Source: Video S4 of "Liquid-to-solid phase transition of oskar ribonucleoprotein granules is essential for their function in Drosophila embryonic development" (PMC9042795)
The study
Oskar mRNA is carried in small granules to the posterior pole of the oocyte. The authors examine the material properties of these granules and alter them genetically, to test what this does to oskar localization, translation and embryonic development.

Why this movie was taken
The authors tethered the low-complexity (LC) domain of human FUS, known to form liquid condensates, to oskar mRNA. The flies express MCP-EGFP-FUS LC, which binds MS2 loops in an oskar6xMS2 transgene. Grayscale is the EGFP signal, marking tethered oskar granules; unbound fusion protein may also contribute. A dissected living egg chamber was filmed under oil near the posterior pole of the oocyte, with no drug treatment stated. Single panel; the printed clock runs from 00:00 to 00:32, read as min:sec, about 0.5 s per frame. Scale bar 10 µm. The exact stage and the image orientation are not stated, and the pale larger patches are not identified.

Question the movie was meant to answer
How, if at all, do FUS LC-tethered oskar granules move near the posterior pole over tens of seconds?

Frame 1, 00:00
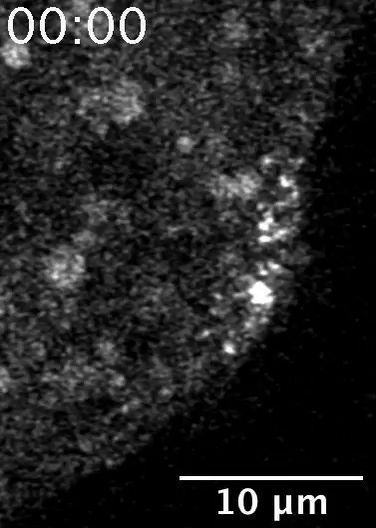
The oocyte gathers oskar mRNA at its posterior pole, where Oskar protein will assemble germ plasm and so specify the embryo's abdomen and germ cells. From other work, nurse cells supply the mRNA, kinesin-1 carries its granules along a weakly polarized microtubule network, and cortical actin with myosin-V and Oskar protein helps anchor them; translation is repressed in transit and switched on at the pole. Wild-type granules are thought to mature into a solid-like state. Here MCP brings the FUS LC domain onto oskar6xMS2, adding many weak, self-associating contacts that could make granules more liquid, and the question is whether they still sit stably at the cortex.

At this moment much of the tethered oskar has already reached the pole: EGFP-bright granules form a broken band about 11 µm long just inside the curved oocyte edge. Most are submicron and clustered, but one body is over 1 µm across, either a fused or enlarged condensate or several unresolved granules. The dimmer cytoplasmic haze probably includes unbound fusion protein, and the diffuse 2–3 µm patches deeper inside remain unidentified. A single frame cannot show whether granules are anchored, drifting or fusing.

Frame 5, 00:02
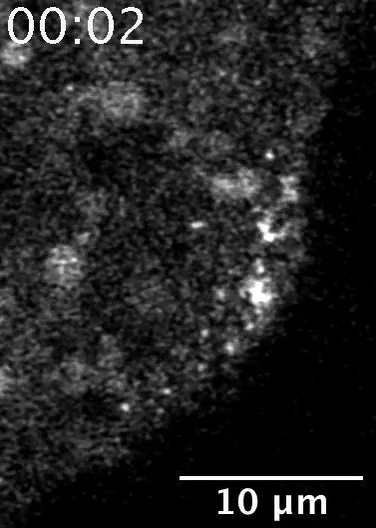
Most tethered oskar granules stay at the pole over these two seconds, while the cytoplasm just inside may still be delivering more. A small elongated EGFP particle, barely above the haze at first and then 4–5 µm inside the band, can be followed about 1–1.5 µm toward the cortex, sharpening as it goes and slowing in the last half second. Its average of roughly 0.6 µm/s lies within the range reported elsewhere for actively transported oskar (up to about 1 µm/s; PMC2585615), although cytoplasmic flow or a granule tilting into focus could give a similar short track.

In the band, isolated granules at both ends keep their positions to within a fraction of a micron, which fits cortical retention, but neighbours in the middle clusters shift and change brightness. The large body loses its compact outline and becomes lobed, so it now looks more like several jostling granules than one smooth droplet. Small focus changes could contribute, and no fusion or separation is clear. FUS LC tethering has therefore not visibly released the cluster so far.

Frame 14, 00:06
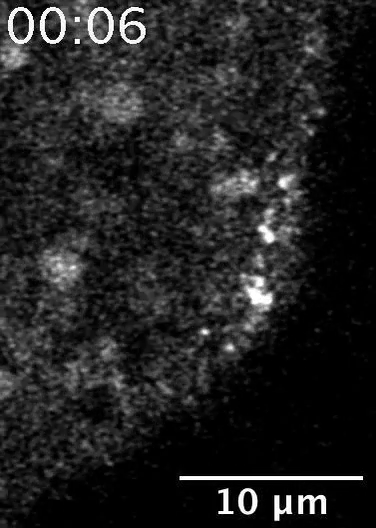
The pole keeps its main store of tethered oskar over these four seconds, while granules in the clusters shift locally. The largest cluster and the one above it stay within about half a micron of where they were, but their lobes change shape and brightness from moment to moment. This fits granules jostling on a slightly flexible cortical attachment, probably actin-based; no clear fusion or separation can be followed.

The inner particle does not continue to the cortex: it stays nearly in place for about a second, dims and disappears. Kinesin cargo can pause, but loss from focus explains the fading best, so directed delivery is now less certain. The diffuse patches barely move, which argues against strong bulk flow here.

Isolated puncta at one end of the band vanish, while faint ones appear along the cortex about 4 µm beyond the other end, from about 5 s. A slight focus change or tilt could explain both, so neither release nor new anchoring is established.

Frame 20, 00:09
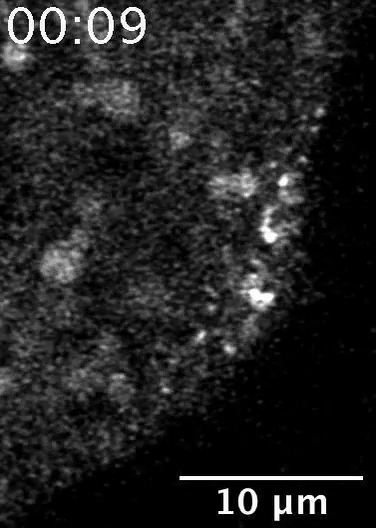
The pole still holds its tethered oskar, and the clearest change is the arrangement of granules inside one cluster. The middle cluster, a bright body with a short chain of smaller lobes, becomes a hook about 2 µm long from around 8 s and briefly curves further before 9 s, while its brightest end stays almost fixed. Probably several granules are linked or separately anchored, perhaps around an unlabelled organelle or along flexible cortical actin. The cluster does not round up as one low-viscosity droplet would, but this resolution cannot show whether each granule is liquid inside.

The largest cluster, next along the cortex, keeps its position and lobed outline. Two small granules near it jitter in place, and a faint punctum about 4 µm farther along the cortex reappears at nearly the same spot for about 3 s. Such confinement fits retention better than free diffusion, although flicker suggests small focus changes. No directed arrival, release or fusion can be followed.

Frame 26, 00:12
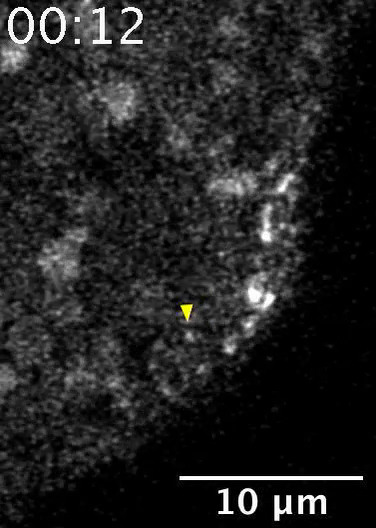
The pole keeps its main store of tethered oskar, but one granule just inside it has begun to move. This is the inner of the two granules that were jittering near the largest cluster. It holds its place until about 11 s, then shifts roughly 0.6–0.7 µm deeper into the oocyte by 12 s, dimming as it goes; the authors' arrowhead begins to follow it here. Its neighbour at the cortex stays put, so the whole field is not simply drifting. The granule may have slipped a weak tether, been caught by local flow or been picked up by a motor; so short a track cannot separate these, and the dimming suggests it is also leaving focus.

The middle cluster's hook straightens into a rod just under 2 µm long, its bright end still nearly fixed. This supports a flexible chain of granules held at one end rather than a droplet rounding up. The largest cluster stays in place and remains lobed, with no clear fusion.

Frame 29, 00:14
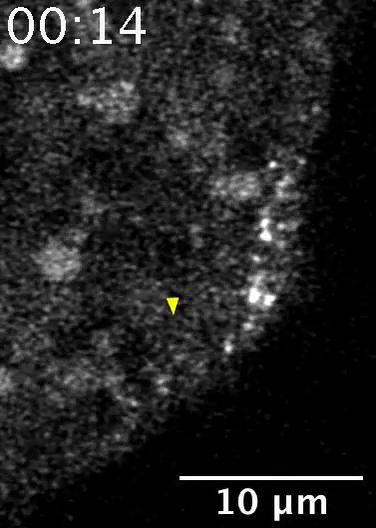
The pole still retains most of its tethered oskar, while the granule that moved inward is lost from view. At 13 s only a trace of it remains beneath the authors' arrowhead, and by 14 s nothing stands out from the haze. The arrowhead travels about 0.9 µm farther inward, but the visible signal cannot confirm that path. The granule probably left the focal plane; dissolving is possible but has no direct support.

The middle cluster's rod resolves into two bright beads with a fainter one beyond, its brightest end still fixed. This strengthens the case for linked or neighbouring granules rather than one elongated droplet. The two main lobes of the largest cluster appear bridged at 13 s but distinct again by 14 s, so this is not lasting fusion.

Small puncta appear beside the outermost cluster and between the other two, then hold position for about a second. They are probably retained granules coming into focus, since no approach is seen.

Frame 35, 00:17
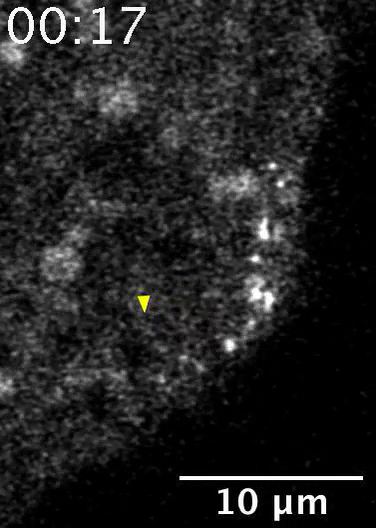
The pole keeps its clustered oskar in place while a single EGFP granule travels away from the cortex in bouts. It re-emerges faintly by 14.5 s about 1 µm beyond where it was last seen at 13 s, sharpens as it almost stops from 15 to 16 s, then moves about 0.4 µm in the next half second, fades and is lost by 17 s. If it is the same granule throughout, it averages about 0.5 µm/s from 13 to 16.5 s, including the stop, and has only been in and out of focus. Pausing and then resuming the same heading, at a speed close to the 0.5 µm/s average reported elsewhere for moving oskar particles (PMC2585615), fits a motor on an inward-directed microtubule better than passive wandering. The nearby diffuse patch does not travel with it, which argues against broad flow, though a fine local current is not excluded.

In the middle cluster, the two beads about 0.8 µm apart become one tapered body by 17 s. Overlap or tilting could produce this as well as fusion, so it must persist to count. The largest cluster stays lobed, and the small granule between these clusters holds its position, consistent with cortical retention.

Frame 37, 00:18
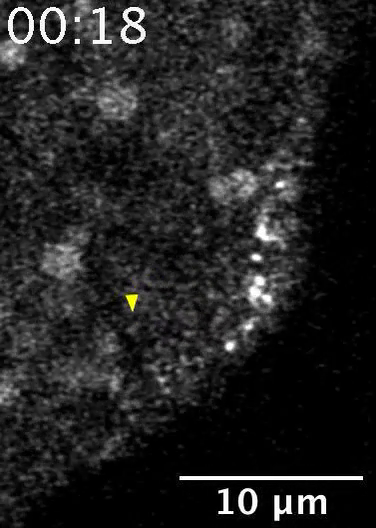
The pole holds its oskar granules in place while the clusters keep rearranging, and neither cluster settles into one smooth droplet. By 18 s the largest cluster resolves into three beads, each roughly half a micron wide and 0.6–0.8 µm from the next. This is the clearest sign yet that it is a group of separate granules, packed closely but not merged, although FUS LC should favour their sticking together.

The middle cluster's tapered body does not round up either. It becomes L-shaped, with an arm about 1 µm long reaching toward the cortex where only faint signal lay before. The granules there probably swung or tilted into focus, so the merging I considered at 17 s now looks more like overlap. The small granule between the clusters stays put, consistent with local retention.

The arrowhead advances about 0.7 µm farther inward, but no granule stands out from the haze beneath it, so continued travel is unconfirmed.

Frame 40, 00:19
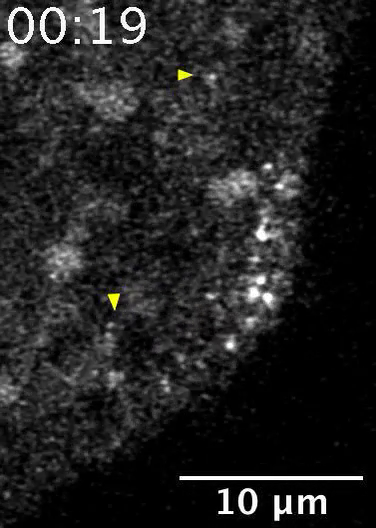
A second tethered oskar granule is now moving in the cytoplasm, while the pole keeps its clusters. This faint granule, about 6 µm inside the oocyte edge, shifts roughly 0.5 µm in 0.5 s, further from the clusters and roughly parallel to the cortex, and the authors mark it. About 1 µm/s would suit motor transport better than slow wandering, but two positions cannot exclude local flow or establish a heading. A weak punctum reappears near the first arrowhead, now about 1 µm farther inward, so that inward track is plausible again, though identity across the gap rests on the authors' tracking.

The largest cluster blurs briefly but still has three separate beads at 19 s, supporting a group of granules that touch without lasting fusion. The middle cluster loses its arm toward the cortex and shows a shorter one running along it, while its bright end stays fixed, as a flexible tethered chain would. The granule between them fades in place, more likely from a focus change than release.

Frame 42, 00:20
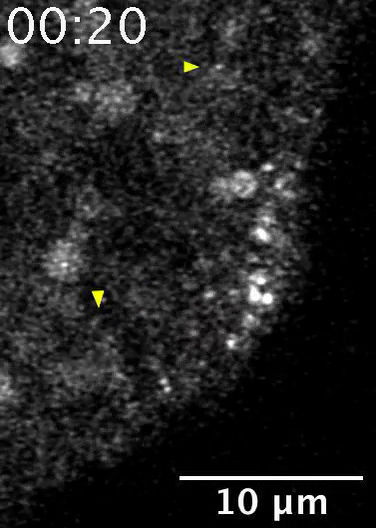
Two tethered oskar granules move through the cytoplasm at motor-like speeds while the pole retains its clusters. The second marked granule barely moves for half a second, then shifts about 0.7 µm in the next, continuing away from the clusters and roughly parallel to the cortex. A pause followed by a run in the same general direction fits motor transport better than steady flow, though the track is still short. The first marked granule is now only a trace; its faint signal and the arrowhead move about 0.9 µm farther inward in one second, with no pause to be seen, so that path is plausible but weakly supported. The two head in different directions over the same second, so one shared current cannot carry both.

The largest cluster keeps its three beads, with the inner two nearly touching but not merging. The middle cluster's bright end remains fixed. The small granule between them brightens again at the same spot, then dims, which supports focus flicker over release. Another granule, about 2–2.5 µm inside the largest cluster, barely moves, which also argues against a common flow.

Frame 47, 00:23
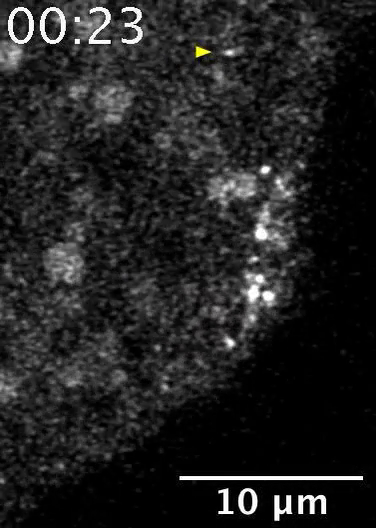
The second marked oskar granule keeps travelling through the cytoplasm, now in a slow, sustained run while the clusters at the pole stay put. It moves about 1 µm in 2.5 s, away from the clusters and still roughly parallel to the cortex, in uneven small steps and without reversing. That is about 0.4 µm/s, so my earlier 1 µm/s described only a brief fast step. The consistent heading supports a motor on a microtubule, and the nearby diffuse patch does not travel with it, although finer local flow remains possible. This run shows a mobile granule, not delivery to the pole. The first granule is no longer marked, and its fate is unknown.

The largest cluster keeps three beads, the inner two now slightly better separated, so their near-contact did not become fusion. The middle cluster's fixed end looks rounder, with a faint arm still beyond it. The granule inside the largest cluster flickers at nearly the same spot and then disappears, probably out of focus.

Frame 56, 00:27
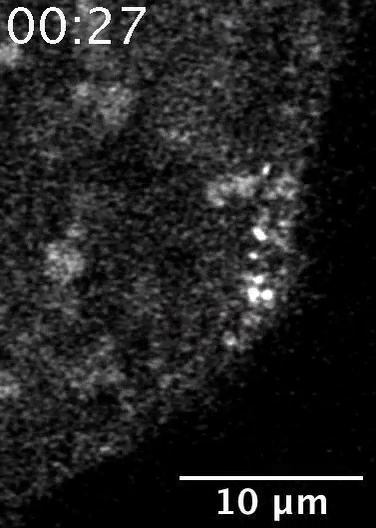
The second marked oskar granule makes one more quick step, about 0.5 µm by 23.5 s, and then disappears while still bright, as the pole holds its clusters in place for another four seconds. The step is about twice its recent pace and continues away from the clusters, drawing slightly nearer the lateral edge, as a motor-driven cargo speeding up after slower progress would. Its loss within half a second at 24 s suggests it slipped out of the focal plane, perhaps still moving; fading from bleaching or dispersal would not be expected to be so abrupt. No other directed run can be followed after that.

The largest cluster still shows three beads. The two nearest the cortex look bridged from about 26 s, yet their centres stay about 0.9 µm apart and do not round up. Close contact or blurring explains this better than fusion, even though FUS LC should favour sticking. The middle cluster's bright end goes from round to a slanted rod under 1 µm long and stays that way while its arm fades. A second bead turning into view beside it, or a deformable granule, would both fit.

The small granule between them flickers but keeps its spot, as does the granule at the band's far end until it dims at 27 s. Such persistence supports local retention, with focus changes causing the flicker.

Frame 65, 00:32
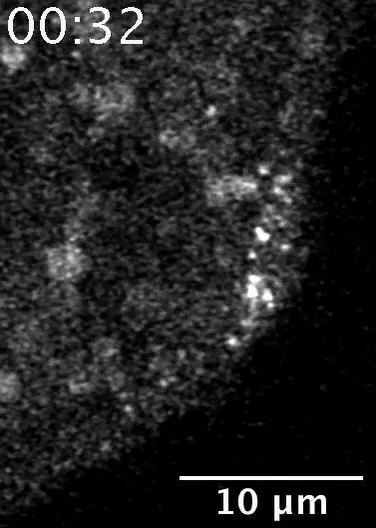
The pole keeps its oskar granules to the end of the movie, while another granule runs through the cytoplasm away from the cortex. It emerges from the haze at 29.5 s about 2.5 µm inside the nearest cortical granule and covers about 1.9 µm by 32 s, going deeper into the oocyte on a nearly straight path. It averages about 0.75 µm/s, is quickest around 31 s, near 1.2 µm/s, and slows to about half its average in the last half second. The diffuse patch beside its path does not move with it. A straight run of changing speed over six positions fits motor transport well; only a narrow local current would remain as an alternative. If it began at the cortex, that start was not seen.

In the largest cluster, the bridged beads separate again, while the inner two join at 30 s, partly separate at 31 s and touch again by 32 s. FUS LC may promote these contacts, but no lasting rounding into one droplet follows. The middle rod tilts about a nearly fixed position, the small granule between the clusters stays put, and the far-end granule brightens again, supporting focus flicker rather than release.

Over 32 s, tethered oskar forms a largely retained, locally jostling polar population with a few mobile cytoplasmic granules. Neither clear fusion nor delivery to the pole is established.

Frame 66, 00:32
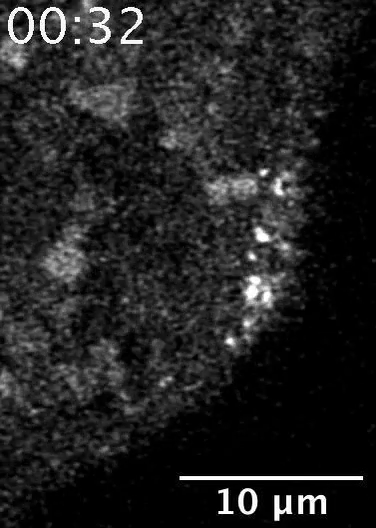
The pole keeps its tethered oskar through this last half second, and only the mobile cytoplasmic granule changes clearly. It stood out about 5 µm from the nearest cortical clusters and now is barely above the haze at almost the same place. Its run is therefore not seen to continue; the granule has probably slipped out of focus, though a pause just before that would look the same. How long such runs last, and where they end, stays unknown.

In the largest cluster, the inner two beads still touch without rounding up. The middle cluster's tilted rod and the small granule beside it hold their positions. In the outermost cluster, two neighbouring spots now look joined as a short curved body, but half a second cannot separate contact from overlap. This agrees with the earlier picture: FUS LC-tethered granules remain locally retained and jostling at the cortex, with no demonstrated fusion or release.

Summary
The oocyte localizes oskar mRNA by combining motor transport with cortical retention. From other work, kinesin-1 moves granules along weakly polarized microtubules (PMC2585615), then actin, myosin-V and Oskar protein help hold them. Here MCP-EGFP-FUS LC-tethered oskar already forms a broken band at the pole at 0 s, and most of it remains there at 32 s. Within the band, granules rearrange locally: the middle cluster forms a hook at 9 s, a rod at 12 s, an L shape at 18 s and a tilted rod by 32 s, while one end stays nearly fixed. The largest cluster resolves into three beads by 18 s, which later touch without lasting fusion. A few granules move farther: one toward the cortex at 0–2 s, one inward from beside the band at 11–20 s, one through the cytoplasm at 19–23.5 s, and one away from the band at 29.5–32 s. Several fade, probably by leaving focus.

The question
Largely answered for this one oocyte. Most tethered granules jitter or pivot locally at the pole (0, 9, 18, 23 and 32 s), while a few run over micrometres. The first marked granule leaves the edge of the band from about 11 s; it is visible to 13 s and again at 14.5–16.5 s, and a faint spot reappears at 19.5–20 s. If these are one granule, it covers about 5.8 µm by 20.5 s at an average of 0.6 µm/s, including a pause, and ends about 4 µm deeper than it began. The second covers about 2.6 µm from 18.5 to 23.5 s, in steps and near-pauses averaging 0.5 µm/s. The late one covers 1.9 µm at 0.75 µm/s. Steady headings, pauses and unmoved neighbouring patches make motor transport the likeliest explanation, since drift of the cytoplasm in other work is about 0.1 µm/s or less before fast streaming begins (PMC2585615). Because the first granule's attachment was never shown, it is possible rather than proven detachment. Without an untethered control at the pole, the movie cannot attribute any mobility to FUS LC; it does show that tethering leaves granules able to move.

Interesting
1. Beads in the largest cluster touch repeatedly without rounding up (18–32 s). In the paper's EGFP-tagged oskar movie (Video S1), two neighbouring granules also stay about 0.7 µm apart for two minutes, so separateness is not special to FUS LC. In its later-stage FUS LC movie (Video S6), adjoining bright bodies at the pole become one compact mass over about half a minute. Slow internal dynamics, separate anchors or a surface coat could keep the beads here apart, and local concentration may decide. I am moderately sure they are distinct, less sure why. Super-resolution imaging would test contact, and half-granule FRAP would test internal mobility.

2. The middle cluster pivots about a nearly fixed end (9–32 s), as if its granules were linked on a flexible cortical tether. The fixed end is fairly certain; the tether is a guess, and tilting could contribute. Fast volumetric imaging with labelled F-actin, then actin or myosin-V disruption, would test it.

3. Both marked granules, and the late unmarked one, move away from the band, although an early particle approaches the cortex. In other work kinesin-1 itself removes oskar/Staufen from the cortex while myosin-V holds it (PMC7112953), so outward runs may be ordinary exchange that FUS LC tilts toward release, or simply mixed microtubule polarity; confidence is low with so few tracks. Many 3D tracks alongside EB1 imaging, comparing MCP-EGFP with and without FUS LC and with reduced kinesin or dynein, would separate bias, motor and tether effects.

